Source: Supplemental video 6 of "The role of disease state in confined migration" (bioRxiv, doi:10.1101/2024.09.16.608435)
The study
The author compares how human cancer cells and healthy cells migrate through narrow collagen I-coated microchannels in PDMS chips, looking at the shape, size and integrity of the nucleus. Cells are seeded next to the channels and enter them on their own, with no external pressure applied.

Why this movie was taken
It is the wider-channel example of the live nls-eGFP experiments; a companion video uses 3 µm channels. The cells are MDA-MB-231, a highly metastatic human breast cancer line, transfected with nls-eGFP (green), which is normally confined to the nucleus; signal in the cytoplasm is used as a readout of nuclear envelope rupture. Only transfected cells are expected to be green. The listed channel width is 10 µm. Single panel, green fluorescence on a dark background, widefield microscope; the channel is not labelled in the frames. Scale bar 10 µm. No clock is printed and the frame interval is not stated; such chips were imaged over several days.

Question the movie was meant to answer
How do the cell and the distribution of its nls-eGFP signal behave over time in and around a 10 µm channel?

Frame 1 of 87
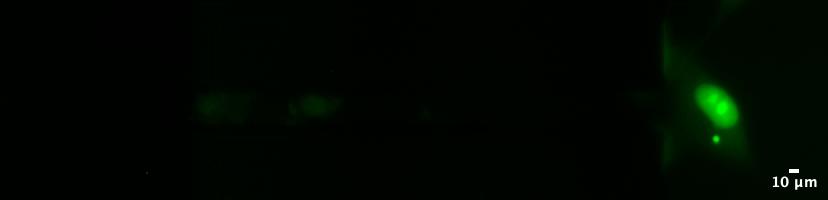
The system is a metastatic breast cancer cell, MDA-MB-231, meeting a collagen-coated channel that it can enter only by its own motility: adhesions grip the collagen, actin pushes the front forward, and actomyosin contraction brings the rear along. The nucleus is the largest and stiffest cargo. Importins carry nls-eGFP through nuclear pores and an intact envelope keeps it concentrated inside, so a sudden loss into the cytoplasm would suggest rupture, and re-accumulation would suggest repair. A 10 µm channel should squeeze the nucleus only mildly compared with 3 µm, so the test is whether the reporter stays nuclear.

At the start, the bright cell's body is outside the channel mouth, spread against the entrance wall, and a very faint process, probably its own, already probes about one channel width inside. Its nucleus is a smooth, unconstricted oval that holds most of the reporter, so its envelope appears intact. Two brighter bodies inside are probably nucleoli, where basic NLS tags often bind RNA. The faint cytoplasmic signal is a baseline, plausibly from newly made or passively leaking protein plus widefield blur, and does not by itself show rupture. A compact spot beside the nucleus could be a micronucleus or a reporter aggregate. Deep in the channel, much dimmer patches that fill its width are probably one or more weakly expressing or autofluorescent cells.

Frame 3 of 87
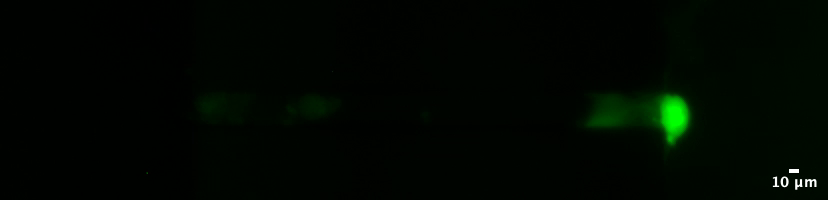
The cell has committed to the channel: it has given up its spread footing on the entrance wall and extended a thick front inside that spans the channel's width, while its rear has rounded up at the mouth. The faint probe that reached in earlier has probably won enough grip to become this front. Adhesion release and actomyosin contraction at the rear, with actin-driven advance at the front, would plausibly explain the shift. The small knob on the rear body may be a retracting tail or the earlier compact spot.

The bright rear body is about the size of the nucleus and is probably the nucleus itself, held up at the mouth; its core is too bright to resolve the nucleoli. Reporter in the channel front is brighter than the earlier cytoplasm, while the dim cells deeper in are unchanged, so this is specific to this cell. Gathering thin cytoplasm into a thicker column could cause it; nuclear leakage could add to it. The nucleus still outshines the cytoplasm about fivefold and the cell's total signal has not risen, so a large rupture at entry is unlikely, although a small leak is not excluded.

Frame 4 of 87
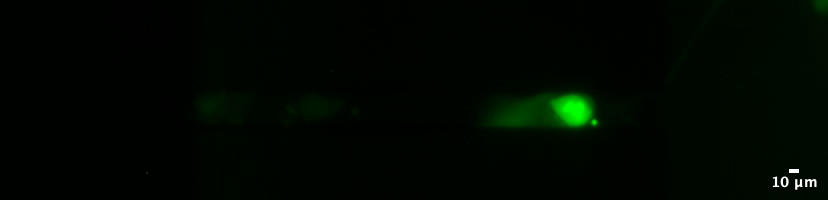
The cell has brought its nucleus through the mouth and is now wholly inside the channel. Front and nucleus advanced by about the same distance, roughly three channel widths in one frame step, so the cell moved as a unit, probably by actin-driven advance and adhesion in front with actomyosin contraction behind. Any hold-up at the mouth was brief, as expected if this width only mildly resists the nucleus.

The nucleus is rounded behind and tapers toward the front, perhaps because the cytoskeleton pulls it forward or the wall shapes it. It still concentrates nls-eGFP strongly, which argues against a large, lasting rupture. Reporter persists in the cytoplasm ahead, especially along one wall, so a small leak or a rupture already resealing remains possible, as do thickness and blur.

A discrete round spot trails the nucleus; it could be the earlier spot or retracted tail material, and a micronucleus or aggregate still fits.

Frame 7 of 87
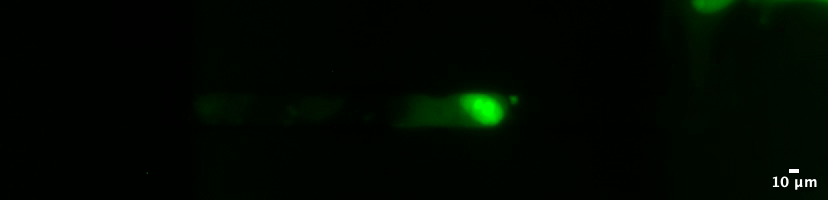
The cell is crawling deeper in an uneven, inchworm-like way. It first shortened: its nucleus edged forward about half a channel width and its rear closed up while the front held its place, leaving rear cytoplasm stretched along one wall. In the next step, the front and nucleus both shot ahead by more than two channel widths. Actomyosin tension probably built while the front adhesions held, and the cell then advanced as the front gained new grip.

During the shortened phase, the nucleus carried a rounded, notched lobe at its leading side, which has since merged back into a smooth oval. It could be a fold, or a bleb pushed out by contraction where the lamina is weak. The nucleus still concentrates nls-eGFP, and cytoplasmic signal did not surge, so this deformation gives no evidence of rupture.

The trailing spot switched walls but kept pace, so it is probably tethered to the cell; it is dimmer now, through focus or reporter loss. Another expressing cell has arrived in the entrance area, while the dim cells ahead are largely unchanged.

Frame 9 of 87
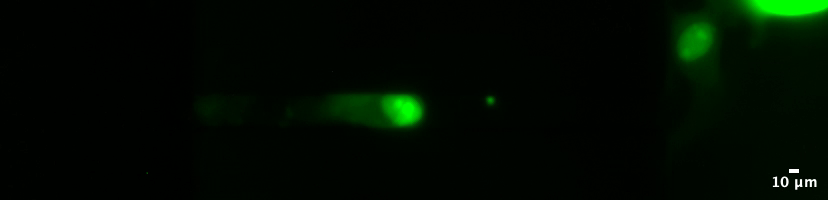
The cell has kept moving persistently into the channel, its nucleus and front each advancing about two and a half channel widths, with a smoothly rounded rear just behind the nucleus. That shape suggests rear adhesions are released efficiently, probably by actomyosin contraction.

The nucleus now spans the channel and still holds two brighter bodies, supporting the nucleolus reading. It looks slightly less bright while the cytoplasm just ahead is brighter. A small leak would do this, but so would small changes in thickness or focus; strong nuclear retention still argues against a large, open rupture.

The trailing spot moved forward less than one channel width and now lies about two behind the cell. The tether I proposed has therefore probably stretched or broken, making shed tail material more likely than a micronucleus held inside the cell body.

The front has reached the nearer dim patch, so contact with a cell there is possible. At the entrance, a newcomer with a smooth, reporter-rich nucleus is spreading along the wall.

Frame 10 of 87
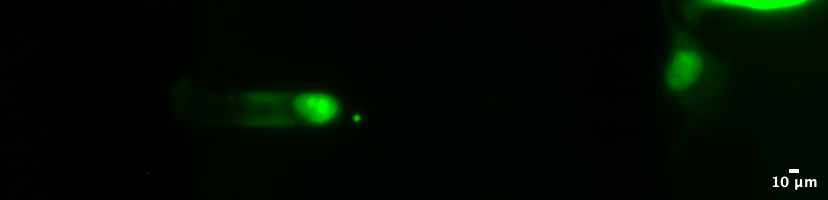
The cell keeps running toward the far end at a steady pace: nucleus and cytoplasmic front each advance about two and a half channel widths, so propulsion in front and rear release remain well coupled.

The trailing spot moved about four widths, closing to roughly half a width behind the rear. My suggestion that it had been shed now looks wrong. It is more likely still attached by a thin tail, too dim to see, that stretched and then recoiled when its grip failed. What the spot contains remains unclear.

The nucleus is a smooth oval with both probable nucleoli, still much brighter than the cytoplasm, so there is no sign of major rupture. Cytoplasmic reporter lies mainly along the two walls, perhaps because the cell spreads up them or organelles exclude reporter from the middle.

Ahead, dim material now reaches and flares beyond the channel's far end, so a weakly labelled cell is probably exiting. The newcomer's nucleus has slid along the entrance wall toward the mouth.

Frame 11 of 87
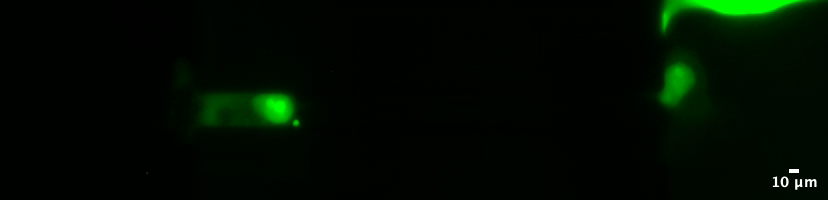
The leading cell has carried its cytoplasmic front to the channel's far exit, but more slowly: front and nucleus each advanced only a little over one channel width, about half the previous step. Its blunt front now fills the channel, perhaps because it is reorganising its adhesions where wall guidance ends or meeting the dim cell ahead. Faint material still flares along the exit wall, but it could be either that cell or this cell's own thin leading edge.

The trailing spot advanced farther than the nucleus and now touches the rear, supporting a tether that pulled it in.

The nucleus is rounder behind, and its two probable nucleoli now overlap in projection, suggesting that it rolled or reshaped. It still clearly outshines the cytoplasm, so there is no sign of a large rupture.

At the entrance, the newcomer extends a tapered process to the edge of the mouth, while a very bright, saturated cell or cluster reaches along the wall behind it.

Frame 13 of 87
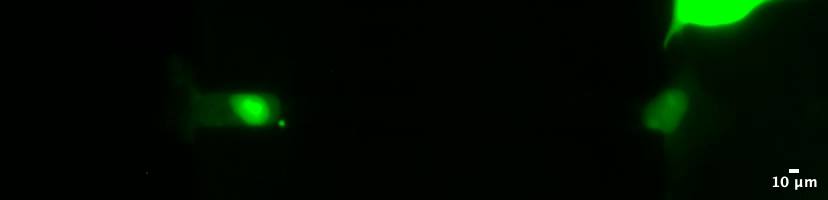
The leading cell is bringing its nucleus up behind a front that has reached the exit: the nucleus advanced a bit over half a channel width while the cytoplasm ahead dimmed, probably because it is beginning to spread into the opening. The fainter, grainy material just outside is largely the same as before and appeared there only when the dim patches left the channel, so most of it is probably the weakly labelled neighbour that went ahead; this cell's own thin edge may add to it next to the opening.

The nucleus moved farther than the rear, so a pocket of cytoplasm now lies behind it, suggesting it is being pulled from the front. The trailing spot kept pace with the rear, supporting the tether. The nucleus stands out more sharply from the cytoplasm, arguing against ongoing leakage.

At the entrance, the newcomer's nucleus has begun to enter the mouth; the "tapered process" I described was probably its narrow nuclear lobe. It is broader and dimmer, perhaps from flattening or focus, without an obvious cytoplasmic rise. The very bright cell has drawn back, leaving a thin tether to the wall.

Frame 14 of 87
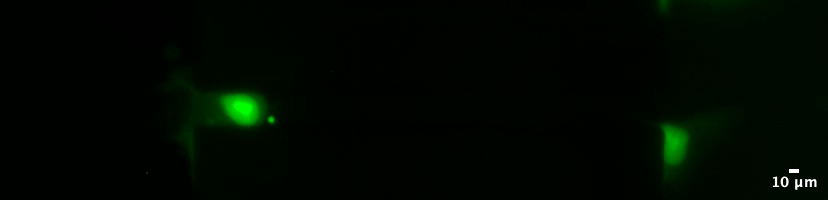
The leading cell is converting from channel-guided crawling to spreading on open surface. Its lamella now runs along the exit wall on both sides of the opening, clearly brighter than the dim, grainy material between the two arms, while the cytoplasm inside the channel dims. The arms are therefore this cell's own front, and the dimmer material between them is probably the weakly labelled neighbour, still sitting just outside the opening. The nucleus advanced only about a third of a channel width, but the rear caught up and closed the pocket behind it, probably by actomyosin contraction. The tethered spot came along. The nucleus tapers toward the exit, suggesting forward pull, and keeps its reporter as the cytoplasm thins, so no rupture is evident.

The newcomer, if this is the same cell, has passed across the mouth instead of entering: its nucleus now lies on the other side, flat against the entrance wall. What I called the start of entry was therefore probably only a partial probe, with wall adhesion winning. Its nucleus is brighter again, so the earlier dimness was more likely shape or focus than leakage. The very bright cell has nearly left the view.

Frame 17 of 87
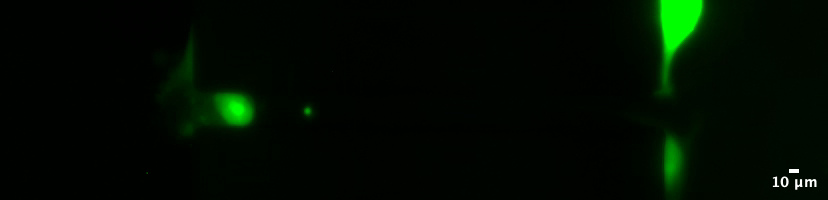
The leading cell is now choosing a direction outside the channel rather than moving its nucleus. Its lamella first spread on both sides of the exit, then lengthened into a pointed sheet along one wall as the other side shrank to a stub, probably because one protrusion gained stronger adhesion and traction. The nucleus crept forward about a fifth of a channel width, then stalled, while the rear closed up behind it. It still concentrates nls-eGFP and the cytoplasm stays dim, so no rupture is evident.

The trailing spot followed briefly, then moved more than one channel width back toward the entrance. A tether that only pulls forward cannot explain this, so the spot has probably detached and drifted, although a slack tether remains possible.

At the entrance, the newcomer's nucleus slid farther from the mouth and lengthened along the wall, without a clear cytoplasmic rise. A very bright cell, probably the one that left, has returned with a flared process reaching the mouth's edge; saturation hides its nuclear boundary.

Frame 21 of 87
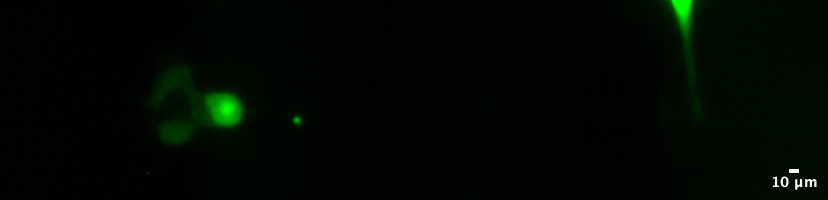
The leading cell is still held at the exit, testing both sides of the opening. Its pointed sheet folded back while the opposite stub grew. The first side then extended again, and both are now short, rounded lobes. My reading that it had chosen a direction was premature: probably neither protrusion holds enough adhesion to win. The nucleus paused, then crept forward about a third of a channel width, probably under weak forward pull. It still clearly outshines the cytoplasm. The slightly brighter lobes fit thicker, rounded cytoplasm, so no rupture is evident.

The trailing spot moved forward about half a width, then slipped partly back, so neither a slack tether nor free drift is excluded.

At the entrance, the newcomer migrated along the wall and out of view. The very bright cell briefly bent a branched tip into the mouth, then withdrew it and swung it toward open space. Its body is now receding, leaving a long, thin process. The channel was probed but not entered.

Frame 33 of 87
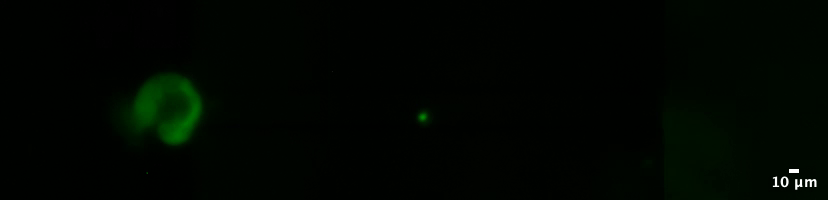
The leading cell has left the channel, and its reporter is now much less confined to the nucleus. One exit lobe again lengthened and collapsed; then the nucleus slid out quickly, trailing a short tail that was soon pulled in, probably by rear contraction. The cell now forms a C around the round dark area that also separated the earlier lobes. That is where the weakly labelled neighbour emerged, so the cell is probably wrapped around it. The nucleus apparently lengthened along this curve.

As it emerged, nuclear signal fell while the lobes brightened about one and a half fold, and the cell's total signal dropped by less than a tenth. Reporter was therefore redistributed or blurred rather than lost, leaving a nucleus less than about twice as bright as its surroundings. This is the strongest hint of envelope rupture so far: in known ruptures the two compartments approach equal brightness (PMC5527285). Nuclear flattening, thicker cytoplasm and defocus could also explain it. No clear re-accumulation follows. A blurred process extended away from the channel, then partly withdrew.

The spot swept about four channel widths back toward the entrance, slipped partly toward the exit again, then crept back, so it has almost certainly detached. The very bright cell left without entering.

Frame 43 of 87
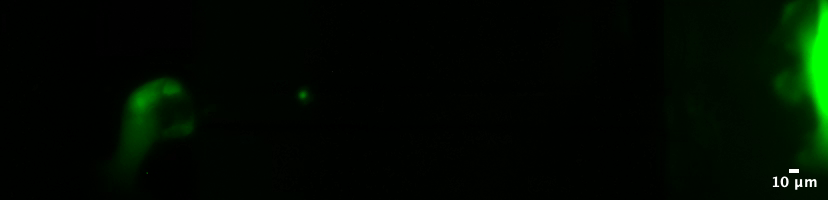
The leading cell is shifting from wrapping around the exit to crawling away from it. It first stayed curled around the dark area, swelling into a broad lobe on one side. It then sent a long, tapered process away from the channel as the opposite arm thinned and dimmed, probably because actin-driven protrusion drew cytoplasm toward the new front. The dark area stayed in place and looks faintly labelled as the arm thins, which still fits the neighbour.

Bright patches first lay near both ends of the curve, then gathered at the bend, and their contrast with the rest of the cell rose from under twofold to about two and a half. They could be a lobed nucleus re-accumulating nls-eGFP or just thicker cytoplasm; without a clear nuclear outline, neither rupture nor repair is established.

The spot jumped toward the exit, drifted slightly back, then jumped again and crossed the channel. Flow could do this, as could an unlabelled crawling cell carrying it.

At the entrance, a very bright cell, possibly the earlier one, extended thin processes ahead of its body and then blurred, rounded lobes, without reaching the mouth.

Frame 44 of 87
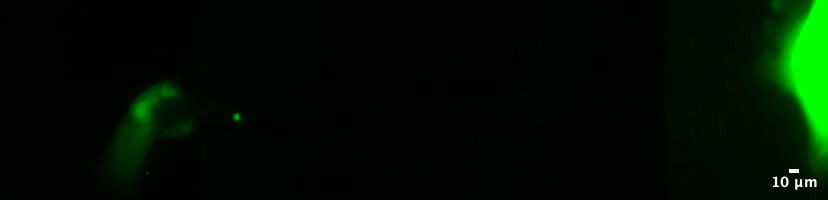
The leading cell is continuing to pull itself away from the exit. The arm still hooked around the dark area is fainter and thinner, the bend has drawn in slightly, and the process pointing away from the channel is broader. Actin-driven protrusion there, with contraction behind, is probably shifting cytoplasm forward. Two compact bright patches at the bend are now more distinct from their surroundings. They could be nuclear lobes or nucleoli retaining nls-eGFP, but with no complete nuclear outline, thinning of the surrounding cytoplasm explains the contrast equally well, so repair is not shown.

The detached spot covered more than half its remaining distance to the exit and crossed the channel again. A crawling unlabelled carrier or flow both still fit.

At the entrance, the very bright cell or cluster advanced toward the mouth with a blunt, convex edge, and the larger rounded lobe is no longer separate. It may have been a bleb that was absorbed or simply hidden by glare. Saturation hides the nucleus and exaggerates its size, and it remains short of the mouth.

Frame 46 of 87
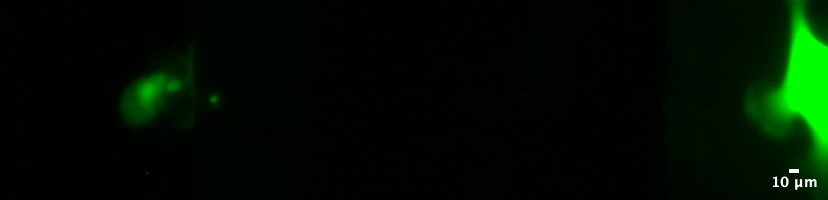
The leading cell has reversed: it has pulled in the long process that pointed away from the channel and gathered into a compact, rounded body just outside the exit. My reading that it was crawling away was premature; that protrusion probably failed to hold its adhesions, and actomyosin contraction drew it back. A faint, thin sheet now lies along the exit wall on both sides of the opening, so the cell probably still grips there. The hook is no longer clear, though a dark gap remains between body and sheet.

A larger bright patch within the body, with a smaller one beside it, could be a nucleus and a lobe retaining nls-eGFP. The surrounding cytoplasm is still labelled and no nuclear edge is clear, so neither rupture nor repair is settled.

The detached spot again moved toward the exit and across the channel.

At the entrance, the very bright cell has become angular, apparently under tension, with a dim, rounded lobe toward the mouth. This may be a bleb, a thin protrusion or a weakly labelled neighbour; it remains short of the mouth.

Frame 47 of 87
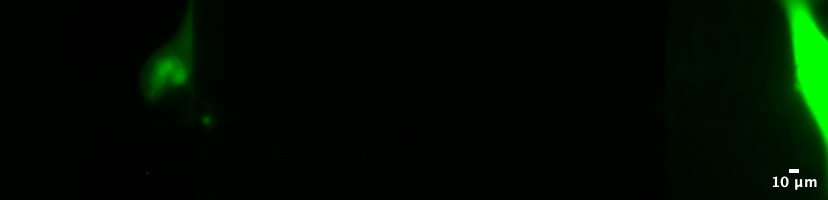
The leading cell has polarised along the exit wall, ending its brief rounded phase. Its body moved sideways and against the wall, and the faint two-sided sheet gave way to a brighter, tapered process on one side, while the other side almost vanished. Adhesions on that side probably gained traction, with actomyosin contraction pulling the body after them. The cell no longer encloses the dark area, so its wrap has apparently been released.

The reporter now forms a curved cluster of bright lobes in dimmer cytoplasm. This could be a folded or lobed nucleus retaining nls-eGFP, or nucleoli within it. The lobes are better outlined, but their brightness relative to the cytoplasm has not risen, so this looks like reshaping rather than new import, and repair remains unproven.

The detached spot crossed the channel again and edged closer to the exit.

At the entrance, the very bright cell drew back from the mouth to a nearly straight, taut edge, and its dim lobe disappeared. A retracted bleb or thin protrusion is now likelier than a neighbour.

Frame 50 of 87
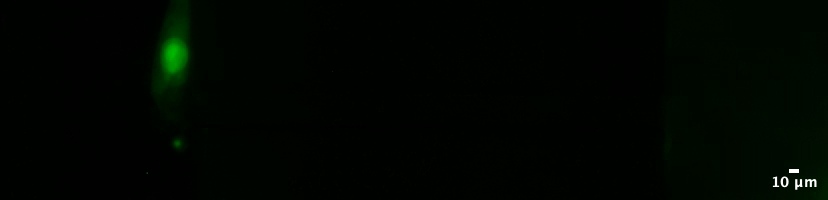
The leading cell has settled into migration along the exit wall, and its nls-eGFP is clearly nuclear again. Its rounded body flattened into a spindle: the process leading away from the opening broadened while a faint tail stretched back toward it, probably as new adhesions spread traction along the wall.

The lobed cluster has become a single smooth oval that lengthened slightly along the cell's axis and is about four times brighter than the cytoplasm. The lobes were therefore probably folds of one nucleus, now smoothed as the cell stretched. The envelope is evidently competent to hold its reporter now. If it ruptured during exit, it has resealed and importins have refilled it, but folding and thick cytoplasm could explain the earlier low contrast without any rupture.

The detached spot left the channel and moved past the cell's tail, so it is not following this cell; flow or an unlabelled carrier still fits. The very bright cell narrowed, then left the entrance area without entering.

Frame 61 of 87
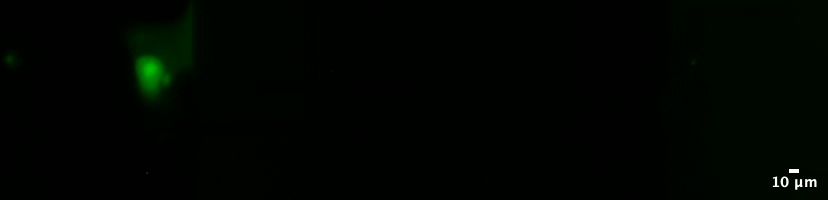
The leading cell gave up its spindle and rounded back toward the exit opening, so "settled into migration" along the wall was premature. It pulled in both processes, probably by adhesion release and contraction. For several frames the reporter filled a broad, grainy body without a clear nuclear edge, its contrast falling from about fourfold to little over twofold. A compact nucleus then returned to one side of the still-rounded cell, and tapered as a dim, angular lamella re-spread against the wall.

This is the clearest loss and return of nuclear contrast so far, but outside the channel, so confinement is not its immediate cause. Rupture and repair would fit, as would mitotic envelope breakdown, though no second daughter is visible. A thick, rounded cell lifting out of focus could mimic either; the wandering spot itself blurred and sharpened repeatedly here, so height changes are likely in this region and focus cannot be ruled out.

A small body now touches the nucleus: perhaps a bleb or a micronucleus. It is not the wandering spot, which brushed past the rounded cell and then drifted away on the other side while the body was already in place.

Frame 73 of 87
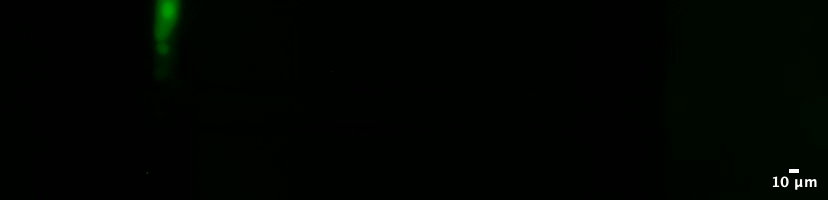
The leading cell has finally turned its grip into travel along the exit wall, away from the opening. It stretched into a spindle with its nucleus aligned to the wall, crawled until the nucleus was nearly out of view, then slid partly back and has barely moved since. The returning cell is probably the same one, although its brief near-exit leaves some doubt.

The nucleus dimmed and blurred on the way out, then came back bright and sharp-edged without a cytoplasmic surge. Changing height or focus explains this better than leakage, and no rupture is evident.

A small round body appeared in the tail behind the nucleus, then lay against it. It is probably the one seen touching the nucleus earlier, and a micronucleus retaining some nls-eGFP now seems likelier than a bleb, since it separated and rejoined as a round unit. A vesicle or aggregate remains possible.

At the entrance, a weakly labelled, rounded cell holding two or more bright lobes passed along the wall without entering; the lobes then drew apart into two ovals. It could be binucleate, lobed, or a recently divided pair.

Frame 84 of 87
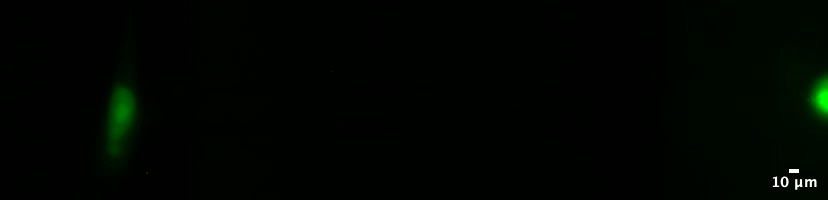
The leading cell has reversed its polarity: the former tail became the front, so travel away from the opening was not final, as I had suggested. While the nucleus edged slightly out of view, the tail spread a faint fork, lengthened, then swung away from the exit wall. The nucleus followed slowly at first, then moved about two nuclear lengths, leaving a thin new tail behind. New adhesions probably gave the lamella traction until the old front released and contraction pulled the body through.

The small round body stayed at the same end of the nucleus and now leads it, so the nucleus apparently did not flip. It still holds reporter well above the cytoplasm, consistent with a micronucleus, though it is now blurred against the nucleus. The nucleus keeps strong contrast with faint cytoplasm, so this unconfined reversal shows no rupture.

A compact spot, perhaps the wandering one, appeared beyond the cell and drifted out of view. A very bright cell returned at the entrance side but remains far from the mouth.

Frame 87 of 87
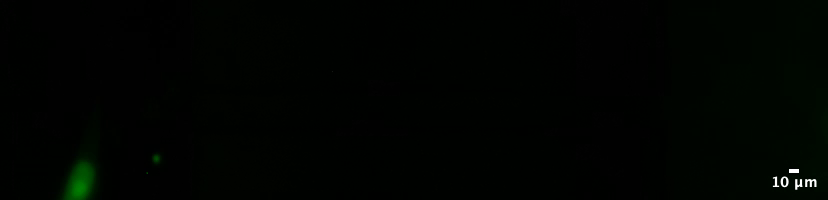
The leading cell has turned its reversed polarity into sustained migration, moving away from both the opening and the exit wall. Its nucleus advanced about two nuclear lengths in all, at a nearly steady pace, while the thin tail kept pace behind. That fits a front, now out of view, with good traction, and a rear that releases smoothly under actomyosin contraction.

The nucleus stays smooth and far brighter than the faint tail, so no rupture is evident. The small leading body passed out of view still beside the nucleus; a micronucleus remains plausible but unconfirmed. A compact spot, perhaps the wandering one, reappeared well to the cell's side in the last frame. The very bright entrance cell left without approaching the mouth.

Overall, this cell crossed the 10 µm channel with its reporter concentrated in the nucleus and no clear rupture. The ambiguous losses of contrast came during or after exit and later reversed, so rupture with repair remains possible, as do rounding and focus.

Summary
MDA-MB-231 cells pull themselves through collagen-coated channels, probably by actin-driven advance and actomyosin contraction at the rear. nls-eGFP reports the envelope: importins concentrate it in the nucleus, and rupture lets it out. There is no clock, so times are frame numbers. About every third frame repeats the one before (roughly 60 distinct images), so brief standstills at those frames are not pauses of the cell.

One cell, spread at the entrance with a faint probe in the mouth (1), entered by frame 3 and had its nucleus inside by frame 4. It shortened once, then ran at about two to two and a half channel widths per image, its front reaching the exit around frame 11. The nucleus waited near the exit (about 13–24) while lobes of cytoplasm spread and wrapped around a dim, rounded area. It emerged around 26–30, and by 33 nuclear contrast was weak.

Outside, the cell was indecisive: it extended and withdrew a process (43–46), polarised along the wall (47), and showed a clear nucleus again (49–50). It rounded up and re-spread by 61, travelled along the wall (73), reversed (84) and was leaving the view at 87. Other labelled cells probed or passed the entrance; none was seen entering and crossing, although dim material already in the channel, probably a weakly labelled cell, left by the exit ahead of the leader (10–11).

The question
The movie answers this partly. In the channel, the cell migrated persistently and its nucleus filled the width with only mild reshaping, about 1.1–1.7 times longer than wide. In the companion 3 µm movie, the nucleus is drawn into a rod more than three times longer than wide. nls-eGFP stayed concentrated in the nucleus in frames 3–21, about four to six times the cytoplasm, so no large, lasting rupture is evident at entry or inside; small or brief leaks could be missed, and the brightest nuclear parts are clipped. The 3 µm cell also kept a contrast of about four, so this pair of movies does not show more rupture in the narrower channel.

Nuclear contrast fell to under twofold during or after exit (about 27–39), rose again from 40 and was clear by 49–50; it fell to little over twofold between 53 and 57 and recovered by 60. Rupture and repair would fit, but so would folding, rounding or focus. During the first fall the cell's total signal changed little, so reporter was redistributed or blurred rather than lost. One crossing cell cannot give a rupture rate. The printed scale bar would make the channel roughly 35 µm wide, but the companion 10 µm movie has a channel of the same size in the image and a bar about 2.6 times longer, so the bar here is probably wrong and the width nearer 10–13 µm.

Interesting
1. Nuclear contrast fell and returned while the cell was rounded outside the channel (53–60). Contraction can rupture nuclei without confinement, at least when myosin phosphatase is lost (PMC5527285); failed mitosis is another possibility. A small body beside the nucleus from frame 60 might be a micronucleus. Confidence is low, because focus was changing. Confocal stacks with a cGAS or BAF rupture reporter and a chromatin marker would separate these.

2. A reporter-bearing spot followed the cell, apparently recoiled on a tether (9–10), then wandered both ways through the channel and out of it (17–64). A second, much dimmer particle ahead of the cell jumped about two channel widths toward the exit as the cell entered (3–4), then slipped partly back, so fluid movement in the channel is plausible for both. The spot may be a shed cell fragment or vesicle; detachment is fairly certain, identity and carrier are not. Membrane and DNA dyes, phase contrast and flow-tracing beads would help.

3. The dim patches ahead left the channel in frames 10–11, just as grainy, weakly labelled material appeared outside the exit, where nothing was visible in frame 9. The leader's brighter arms then closed around that material (14–44). It probably followed a weakly labelled neighbour out and wrapped around it, which may have delayed its exit and bent its nucleus; the 3 µm cell, with no visible neighbour, turned out along the wall without curling. Confidence is moderate, since glow from the arms hides the neighbour later. Phase contrast with a whole-cell dye would test it.

